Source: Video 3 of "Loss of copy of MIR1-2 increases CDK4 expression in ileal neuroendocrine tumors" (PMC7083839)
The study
The authors ask whether MIR1-3p, a microRNA encoded by a gene on chromosome 18, affects human neuroendocrine tumour cells. They transfect it, or a control microRNA, into two pancreatic neuroendocrine tumour lines, BON1 and QGP1, and also study patient tumour samples.

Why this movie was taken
It is the control for the QGP1 growth experiment; a companion movie shows QGP1 given MIR1-3p. QGP1 cells were reverse transfected with control microRNA and, 16 h later, imaged every 2 h in an Incucyte ZOOM live cell microscope. Single panel, greyscale transmitted-light images with no fluorescent marker, one representative section of the plate. The printed clock runs from day 0, 0:00 to day 3, 22:00 (94 h). Scale bar 300 µm; field 1.70 x 1.27 mm. The cell line and treatment are inferred from file order, as no label in the frames names them.

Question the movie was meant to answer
How do QGP1 cells given control microRNA grow and cover the plate over about four days, as a baseline for comparison with MIR1-3p?

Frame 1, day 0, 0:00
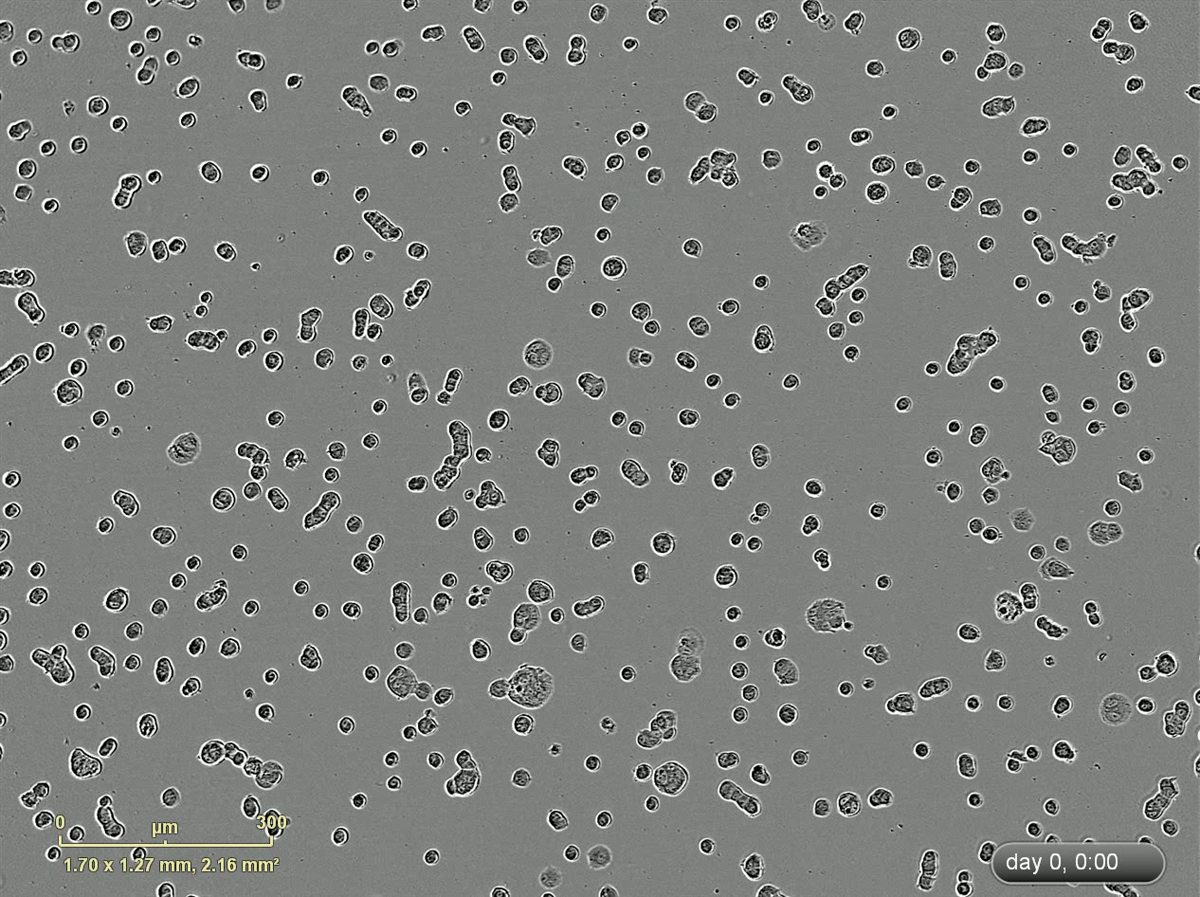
QGP1 cells are human pancreatic neuroendocrine tumour cells that grow attached to plastic. Such epithelial-type cells generally grip the substrate through integrins, spread by pushing out actin-rich edges, hold neighbours through cadherin junctions and expand by division into islands that eventually merge. A microRNA loaded into Argonaute represses matching mRNAs. The control microRNA should lack MIR1-3p's targeting while exposing cells to the same transfection stress, so this population sets the baseline for attachment, division and death.

Sixteen hours after reverse transfection, in which cells are plated directly onto the transfection mix, the population is sparse and has barely begun to spread. Most cells are compact and rounded, about 20 µm across, and thick enough to give a bright phase rim. Many are single, while others sit in pairs, short chains or small clumps. These groups could be recent divisions, incompletely separated cells or early aggregates, which one frame cannot settle. A minority have flattened into broad, thin, granular cells or patches, the largest about 60 µm wide, showing that the surface supports spreading. Some may be polyploid or multinucleate. A few tiny, shrunken bodies are probably dead cells or fragments left from plating and transfection. Most of the plastic is still free, so space should not yet limit growth.

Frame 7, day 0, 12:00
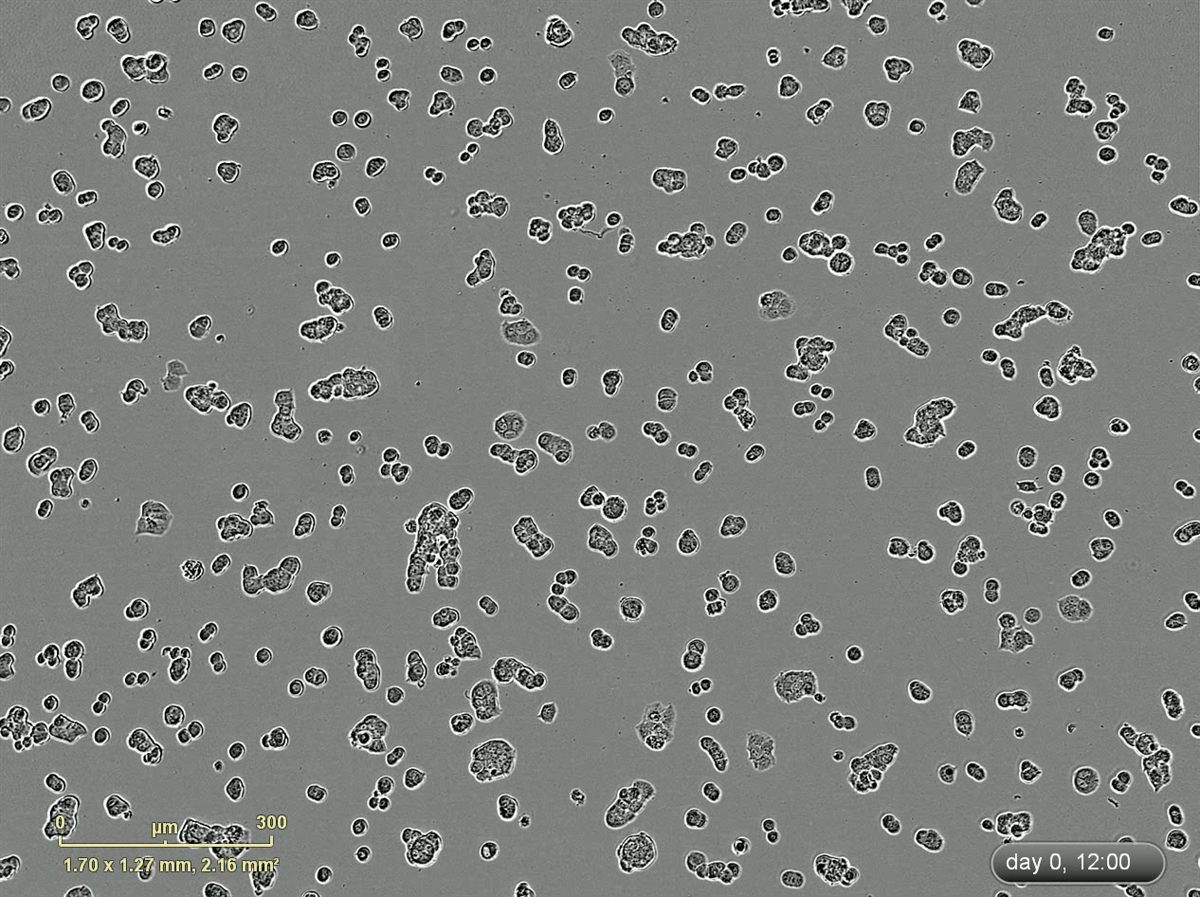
The QGP1 population is moving from mostly single cells to pairs and small islands, probably through both division and local adhesion. Many isolated round cells have given way to closely apposed doublets, triplets and quartets, the pattern expected when daughters stay together after cytokinesis. Contact also contributes: a short chain and a neighbouring elongated group draw together over several hours into one forked cluster. Cadherin adhesion and actomyosin tension could hold and reshape such groups, though neither is visible here. The whole field shifts together between time points, so that displacement is not collective migration.

Most cells remain compact with bright rims, so grouping is outpacing spreading. A minority stay broad and thin, and some change from smooth to angular outlines, consistent with remodelling of their adhesive edges. At least one rounded cell breaks into a cluster of blebs late in the interval and stays that way, suggesting apoptosis, so the control has some background death. Plentiful open plastic still leaves room for growth.

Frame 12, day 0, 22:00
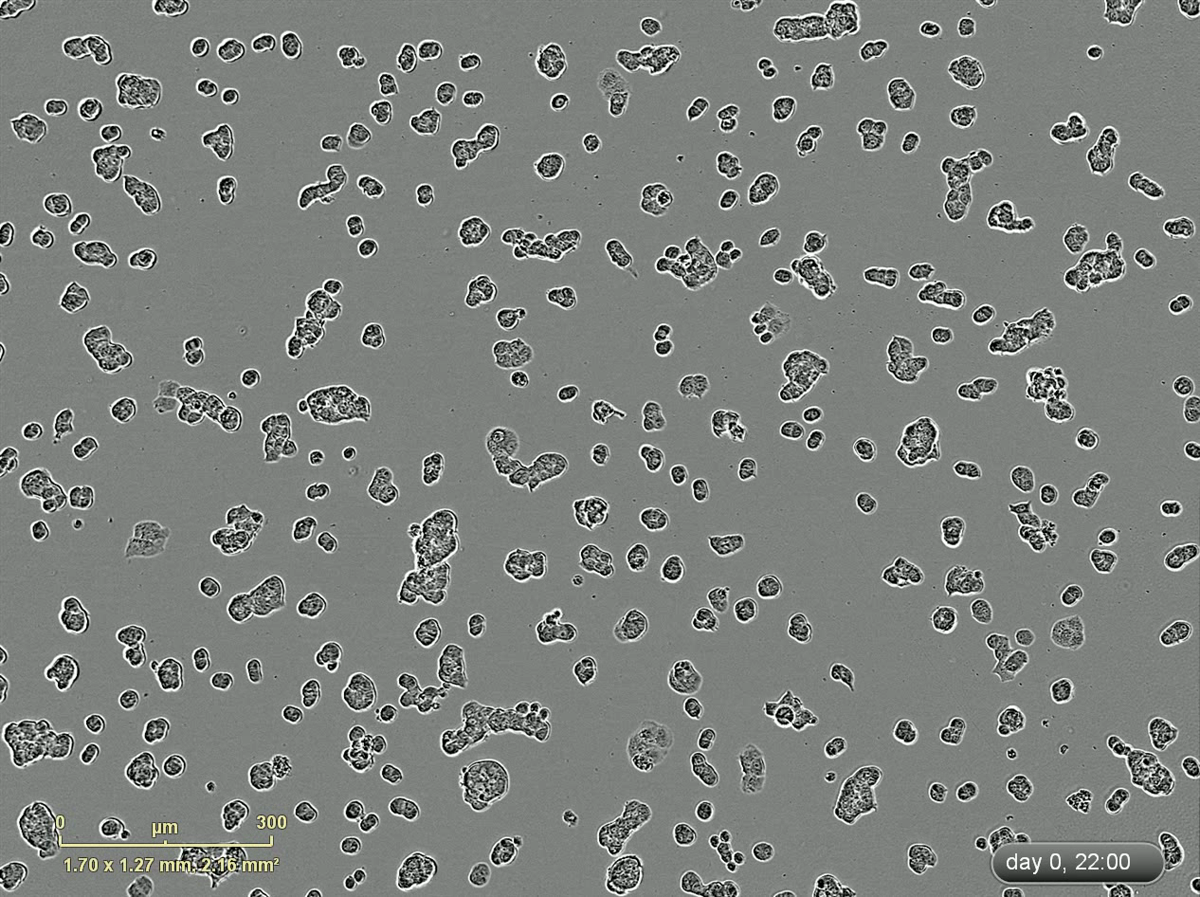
The QGP1 population is consolidating: neighbouring groups join and tighten into multicellular islands, so separate bodies become fewer mostly by joining rather than by cell loss. The forked cluster closes its internal gaps by about 18:00, then forms two compact lobes joined at a waist, as expected if cadherin contacts spread while actomyosin tension shortens free edges. Below it, smaller groups link into one elongated island by 20:00, and a thin, flattened cell joins a nearby chain. These mergers show that island size here reflects adhesion as well as division.

Some death continues beside this growth. The cell that broke into blebs stays fragmented until 16:00 and has left its place by 18:00, when a matching blebbed body, probably the same one, lodges about 100 µm away against a two-lobed island; it is gone by 22:00. Losing grip after at least six hours of blebbing fits apoptosis better than the brief blebbing of mitosis. A second round cell breaks up by 18:00 and stays that way. By contrast, one island cell is knobbly only at 14:00, so brief blebbing also occurs. A flat cell now holds a round, refractile inclusion. Most islands remain thick and bright-rimmed, and most of the plastic is free.

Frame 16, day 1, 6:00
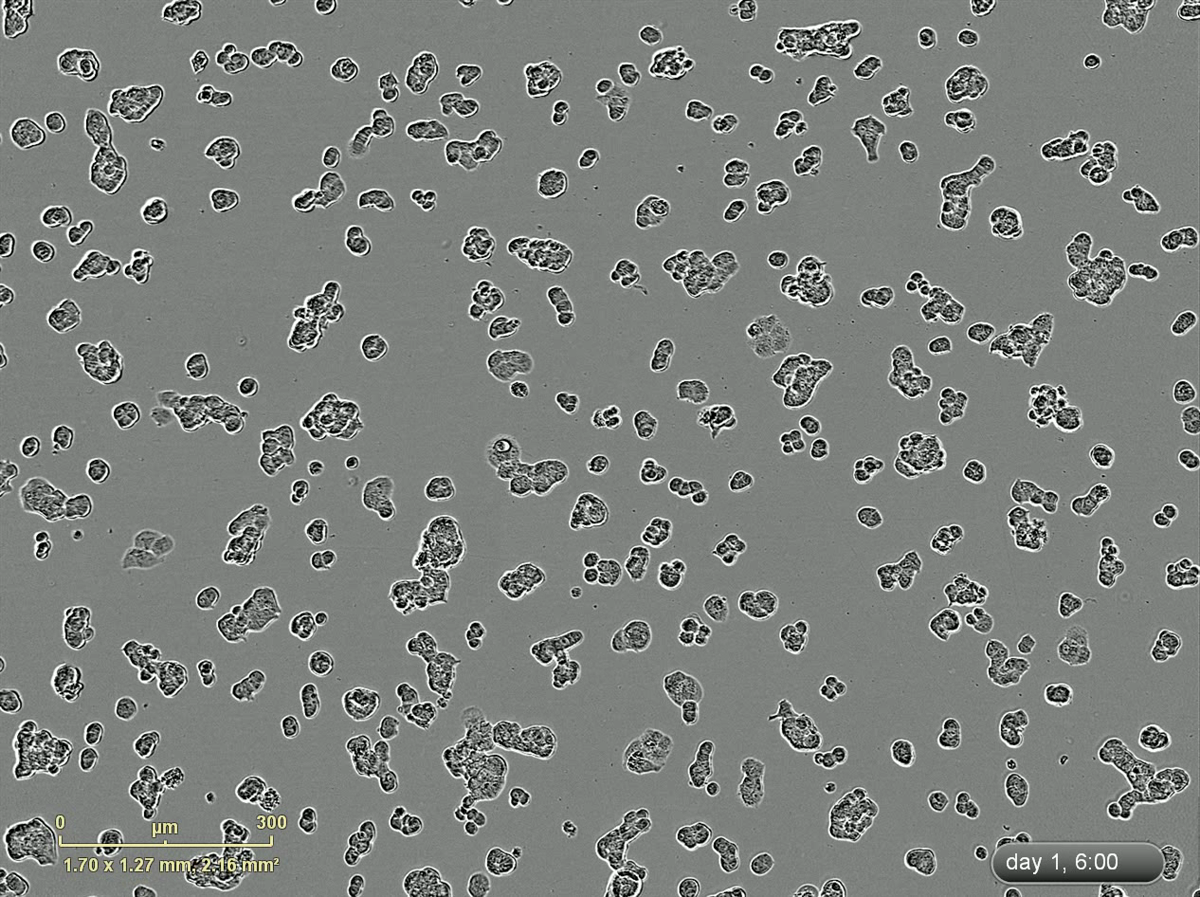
QGP1 cells are now enlarging islands by two routes that can be told apart. One round cell becomes a three-lobed group by day 1, 0:00, gains about one more lobe by 4:00, then touches the island below it by 6:00: probably division first, adhesion second. Compact quartets are also commoner, fitting successive divisions whose daughters stay attached. By contrast, a large rounded island meets its elongated neighbour around 2:00 and joins it by 6:00, so cover is redistributed without needing new cells. A thin sheet spreads from the junction, showing that islands can still extend flat edges.

Some broad, thin bodies noted earlier as possibly polyploid now resolve into several cells, so at least some are small flat colonies; one clearly consists of three flat cells by 4:00. Two knobbly bodies stay blebbed for hours against healthy-looking neighbours, supporting apoptosis over mitotic blebbing there. The round cell that broke up the evening before stays blebbed until 4:00, about ten hours in all, and is gone by 6:00, as expected of a dead cell losing its grip. One flat cell keeps a large round inclusion, perhaps a vacuole or an engulfed cell. Open plastic still leaves growth unrestricted.

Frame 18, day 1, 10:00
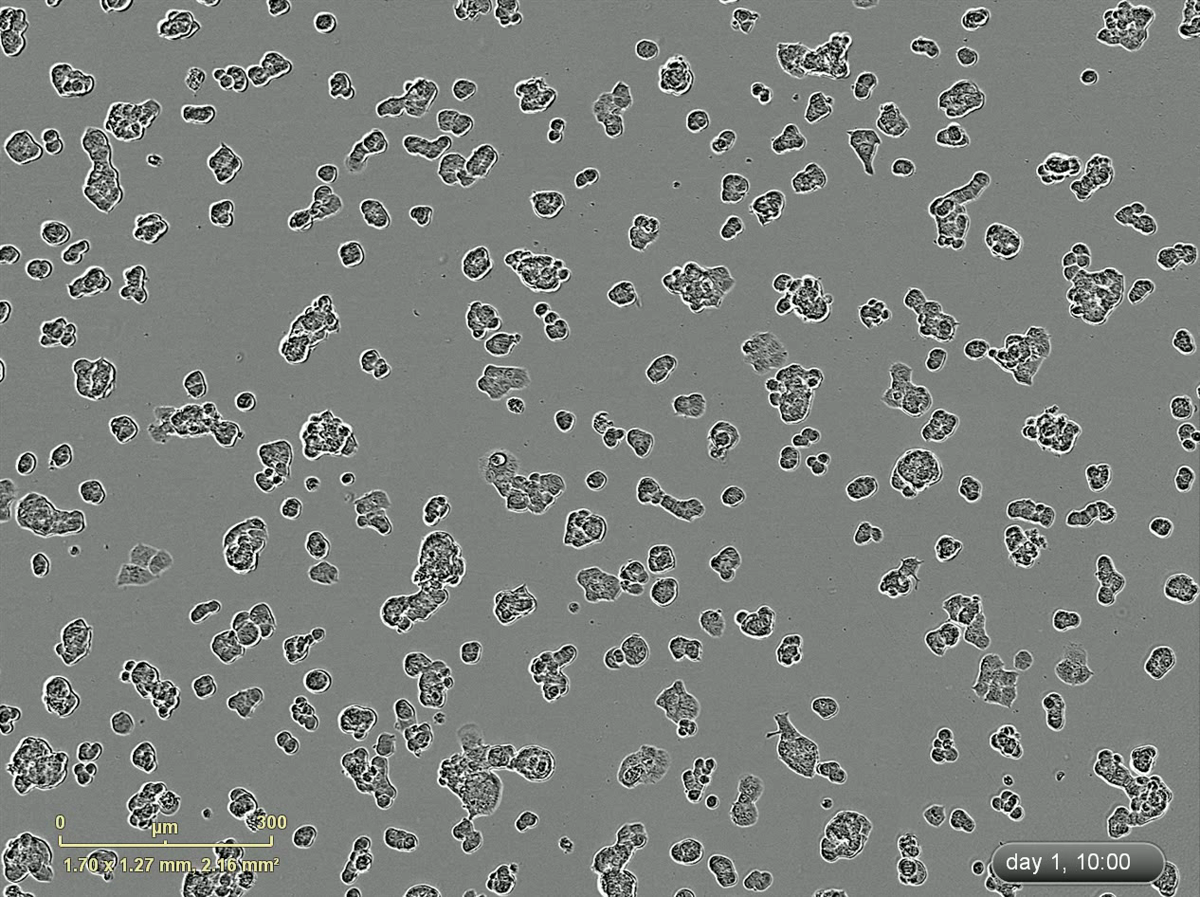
QGP1 cells are beginning to trade height for contact area, with several groups flattening onto the plastic. In one compact cluster near the middle of the population, lobes still bright-rimmed at 8:00 become a thin, angular patch by 10:00, and a nearby doublet loses its rim in the same way. Elsewhere a smooth oval group turns star-shaped and another opens into a flat polygonal sheet. Actin-driven protrusion and new integrin adhesions are the likely cause, so cover can rise without extra cells.

Spreading is reversible: one broad, sharp-edged patch draws back into thick, rounded lobes by 10:00, perhaps through contraction or mitotic rounding.

Growth and adhesion continue beneath this. A lone round cell becomes lobed, which suggests division, while a single cell links to a neighbouring short chain. The island pair joined earlier stays attached, so that contact is stable. The flat cell also keeps its round inclusion. Most islands remain compact, with ample free plastic.

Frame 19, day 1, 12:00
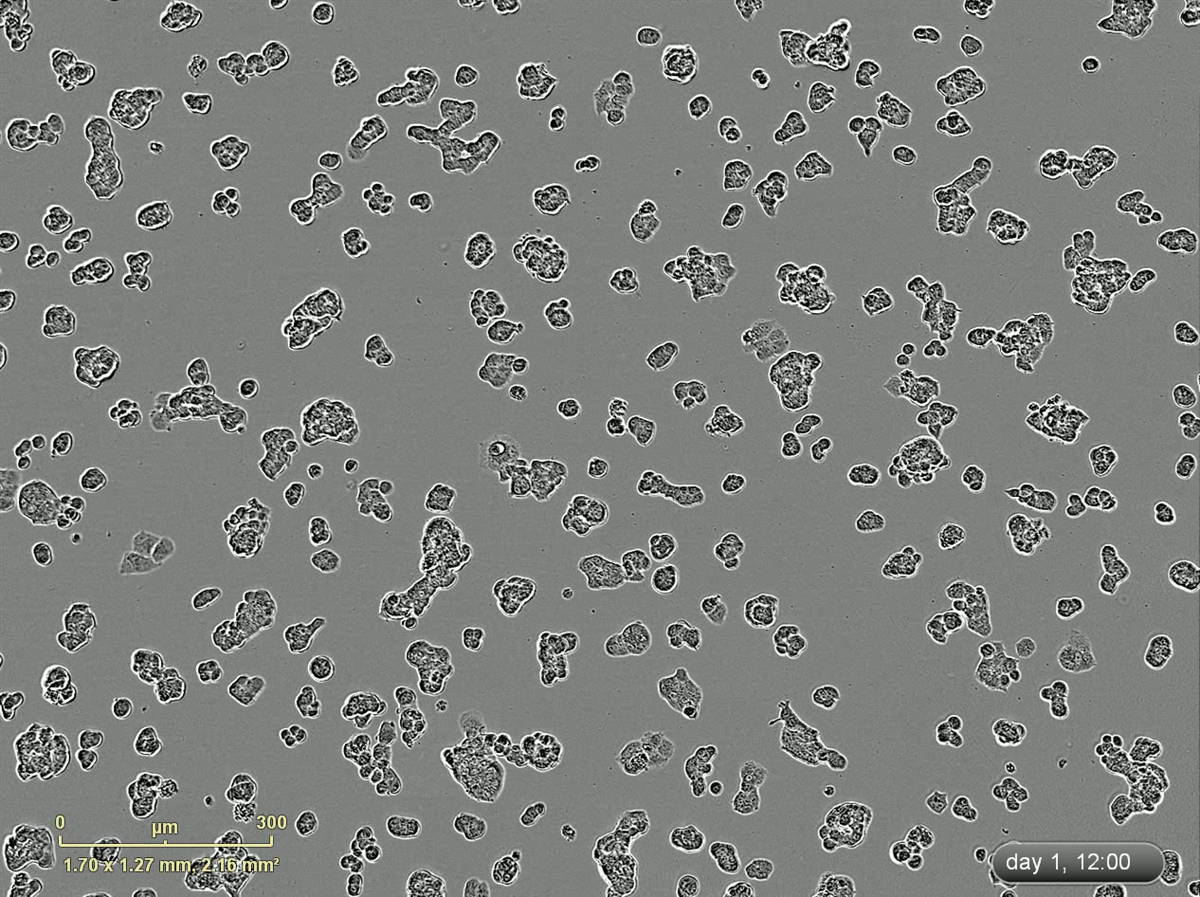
QGP1 cells are dividing within small groups while neighbouring groups keep fusing. Several smooth, compact bodies and doublets become four-lobed by 12:00, as expected if sister cells divide nearly together and the daughters stay attached. Their footprint barely grows, though, so some lobes may be existing cells that rounded up and became separately visible. Lobe counts therefore overstate division.

Adhesion gives the clearest gains in island size. Three neighbouring groups join into one branched island, and a three-part chain loses its internal boundaries to become a smooth two-lobed mass, probably as cadherin contacts widen and cells press together.

Spreading remains uneven and reversible. A smooth tail on one large island breaks up into a knot of round lobes, through mitotic rounding, contraction or early blebbing, and a flattened wedge-shaped cell or group becomes lobed. Meanwhile the thin three-cell patch stays flat, so stable spreading is possible for some cells. Plastic remains plentiful.

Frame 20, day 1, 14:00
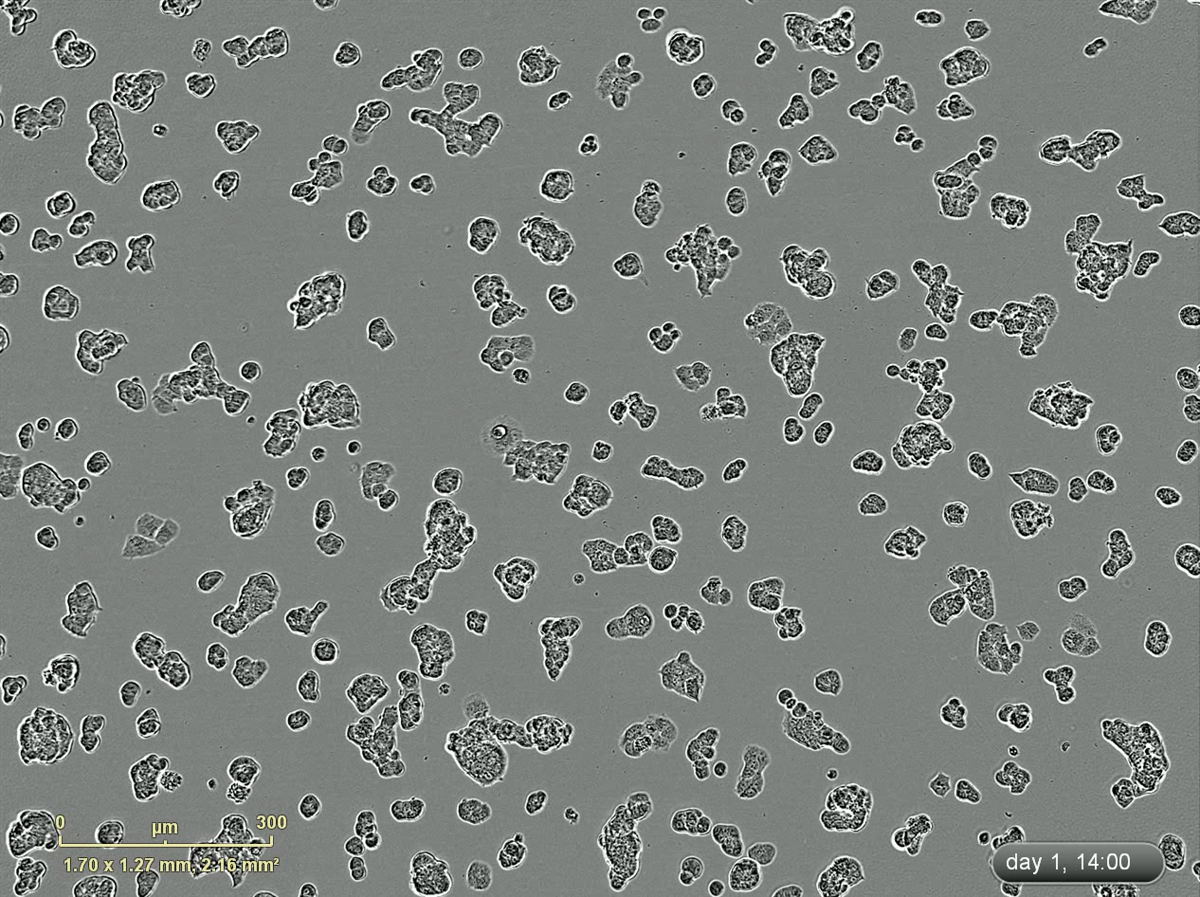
QGP1 groups are cycling between separately rounded cells and smooth, compacted clusters. Several lobed quartets become smoother doublets or triplets within two hours without visibly losing cells, probably because sister cells widen their cadherin contacts and press together. Conversely, at least two smooth oval bodies become three- or four-lobed. Division is possible there, but the two-way change strengthens the caution that lobes alone are a poor count of new cells.

Consolidation also extends to larger groups. Beside the flat cell with its persistent inclusion, several rounded cells and a neighbouring cluster become one broad, angular patch, suggesting cell-cell adhesion and spreading together. The beaded bridge between a large island and its round neighbour also smooths into a continuous neck, so that connection is maturing.

Spreading is still local: another small cluster flattens and loses much of its rim, while a long pointed process on an elongated island retracts. The thin three-cell patch stays flat, and plastic remains plentiful.

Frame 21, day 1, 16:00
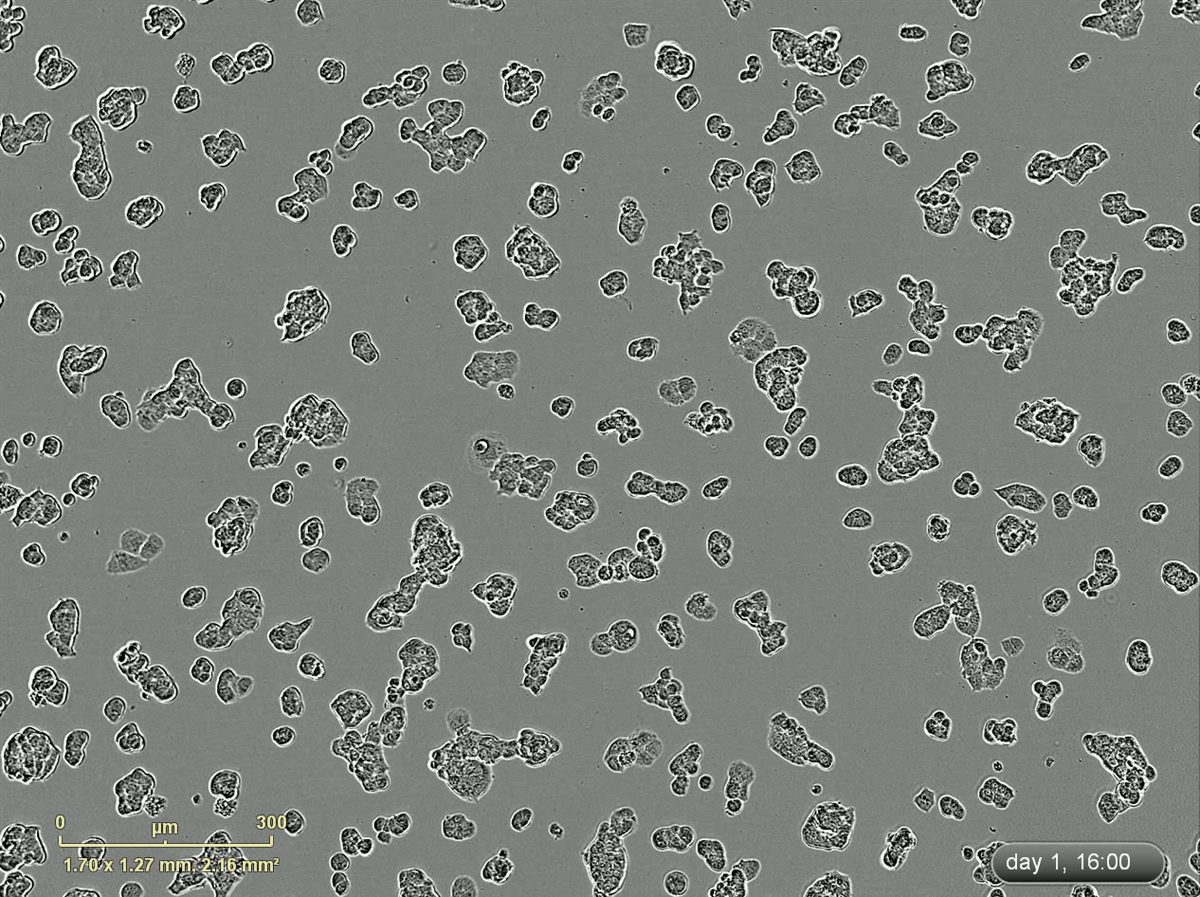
QGP1 groups are linking into longer branched chains, so neighbour adhesion again dominates the gain in island size. Four groups beside the largest island of the lower left become one branched string, spanned partly by small rounded cells; two clusters that nearly touched now meet, and other close pairs join. The beaded bridge between a large island and its round neighbour stays smooth and straightens, consistent with a maturing, tensioned contact.

Division remains likely but unproven: several smooth round bodies turn into triplets or quartets, while one diamond-shaped sheet and one end of a two-lobed group break into separate round lobes, perhaps mitotic rounding or contraction.

Spreading advances locally. A heart-shaped doublet opens and one half thins, losing its rim, and two round cells beside a flat patch smooth into it. Two knobbly bodies stay blebbed yet attached to healthy-looking neighbours, probably apoptotic cells still held by adhesion. Ample plastic remains.

